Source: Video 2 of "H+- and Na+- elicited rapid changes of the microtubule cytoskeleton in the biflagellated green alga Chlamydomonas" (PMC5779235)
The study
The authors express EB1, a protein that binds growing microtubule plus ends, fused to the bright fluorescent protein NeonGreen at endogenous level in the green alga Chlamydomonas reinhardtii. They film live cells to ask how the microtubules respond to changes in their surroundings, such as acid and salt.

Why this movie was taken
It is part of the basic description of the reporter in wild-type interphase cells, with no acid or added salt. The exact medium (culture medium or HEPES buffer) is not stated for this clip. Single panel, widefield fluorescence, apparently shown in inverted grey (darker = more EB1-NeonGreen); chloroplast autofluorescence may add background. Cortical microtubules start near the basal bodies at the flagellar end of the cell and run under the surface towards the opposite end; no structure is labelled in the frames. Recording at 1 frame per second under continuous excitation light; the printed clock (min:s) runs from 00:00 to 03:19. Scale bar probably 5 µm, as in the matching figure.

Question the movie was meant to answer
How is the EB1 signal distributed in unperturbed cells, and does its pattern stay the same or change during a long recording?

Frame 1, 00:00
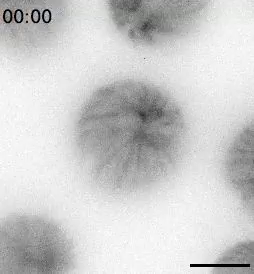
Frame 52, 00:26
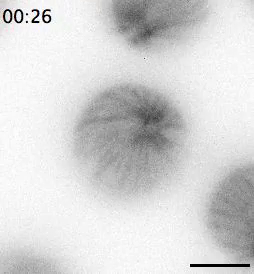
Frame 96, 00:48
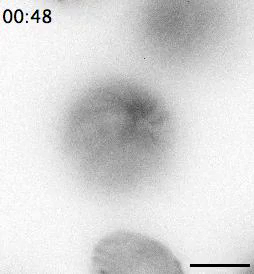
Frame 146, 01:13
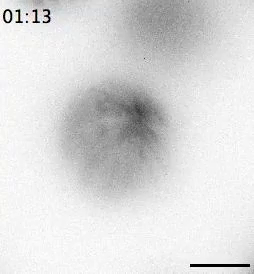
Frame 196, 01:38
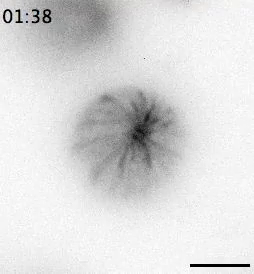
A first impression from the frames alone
The switch may involve the whole field: early neighbours also lack clear comets, late neighbours carry bright poles and spots. Frames: before about 00:57 the upper neighbour shows a focus with a long curved streak, the right neighbour shows fine parallel lines, and the lower neighbour is nearly featureless with a crisp edge. From about 01:47 onward, several neighbours show discrete marginal spots, dense polar EB1 and many short arms. Inference: a shared cause such as medium, temperature, light dose or time since mounting may act on all cells, rather than a cell-autonomous event. Newly arriving cells already in the comet state would argue against a purely local illumination effect, but their exposure history is unknown. Different cells and orientations are being compared, so this is suggestive only.

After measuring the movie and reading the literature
Neighbouring algae may share one microtubule switch
In one movie of green algae, one central cell (1 of 1 followed) changes from still microtubule outlines to moving growing tips at about 75 seconds, while neighbours seen earlier look stiller and paler near the rim than neighbours seen later, but no neighbour (0) is followed through a change.

What is missing comes first. No neighbour is followed from one state to the other (0 cells), the recording is cropped, and no cause was tested. The field-wide claim therefore cannot be settled here.

The central alga does change state. For about 70 seconds its microtubules appear as a fixed cage; then outward-moving EB1 tips begin in most directions at about 72-90 seconds and continue. Its image correlation over 12 seconds falls from 0.64-0.66 to 0.28-0.49. The sharp first 35 seconds are also still, so focus is not the cause. An automatic speed fit agrees only roughly: 17% outward early, 59% late, with a gradual rise before the switch.

The neighbours are less clear. Near-rim contrast is higher in 5 of 5 late episodes (29.5-36.4) than in 3 of 3 early ones (11.5-21.9), but it is not corrected for body brightness, some masks were poor, and the episodes may include repeat cells. Other measures do not support a clean split. Correlation over 8 seconds is 0.86, 0.46 and 0.44 early and 0.63, 0.49, 0.23 and 0.79 late. Spot density does not separate them, and brightness ratios overlap. Only the upper early cell is demonstrably still, with its pole and curved streak fixed for tens of seconds.

Two sights go against a simple shared switch. An early lower-right cell has a dark rim patch. The upper cell seen from 1:49 is pale at the pole, then very dark by 1:55; if that is a real change and not rotation, it comes half a minute after the central one.

Other movies give context. In Video 3, 4 of 4 cells lose clear comets in light and 4 of 4 have bright tips after the second dark period; the return is weaker after the first and not seen after the third. Here the central cell gains comets in the light, so that rule alone does not explain it. The switch itself was found in none of the four other movies opened.

The paper already shows the central event (Figure 1f1), calling it unpredictable in one place and light-triggered in another. The neighbours are not discussed in the passages read. Methods describe 100-frame streams, so a join near 1:40 is possible, though central streaks cross it.

I put a shared condition at 45%, independent switching at 35% and viewing differences at 20%. The uncropped recording, scored cell by cell, would decide.

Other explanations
1. Cell-by-cell switching, 35%. For: the paper calls it unpredictable; no neighbour is followed; the upper late pole darkens only at 1:50-1:55. Against: 5 of 5 late over 3 of 3 early in rim contrast, though from few and perhaps repeated cells.

2. Orientation, focus or the crop makes the neighbour difference, 20%. For: different cells and sides; motion scores and spot density do not separate early from late; the lower early cell's pole is off-screen. Against: the upper early cell shows its pole sharply with a fixed streak, and pole/body ratio is 1.50 early, 1.89 late.

The three readings above are alternatives for the neighbours and add to 100%. Lesser checks: bleaching or display scaling is unlikely, since background stays near 240-250 and central body level drifts only from about 96 to 87, while contrast rises. A join of two 100-frame streams near 1:40 is possible and could hide a gap before the late neighbours; central streaks run across it, and the central switch comes earlier.

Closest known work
PMC5779235 (opened) is the nearest known, and is the source. Same: the central bird-cage-to-comet switch, already reported in Figure 1f1; several cells losing and regaining comets together with light and dark (Figure 1f2, Video 3); comets returning about 45 s after acid is washed out. Different: it does not compare the neighbours in Video 2. What is left as new is only the early-late difference between neighbours in one field (3 and 5 episodes) and the untested idea that it is shared.

Four searches gave no closer hit; no other paper was opened. PMC8718804 (blue light alters PC3 cell motility) and PMC3672205 (VEGF makes EB1 bind along microtubules) were seen as abstracts only. Harris et al. 2016, cited for the reporter, was not found or opened, so absence from print is not established.

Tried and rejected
Static spot density: no separation early/late, nor between active and frozen cells of Video 3. Registered correlation of neighbours: no general separation, informative mainly for the upper cell. Whole-field segmentation lost the central cell in most frames, replaced by a disc-template tracker. Linking the upper neighbour early to late: not possible, it blurs after 0:47 and other blurred cells pass. Defocus as cause of the central switch: rejected, the sharp first 35 s also lack motion. Bleaching and display scaling: not supported.

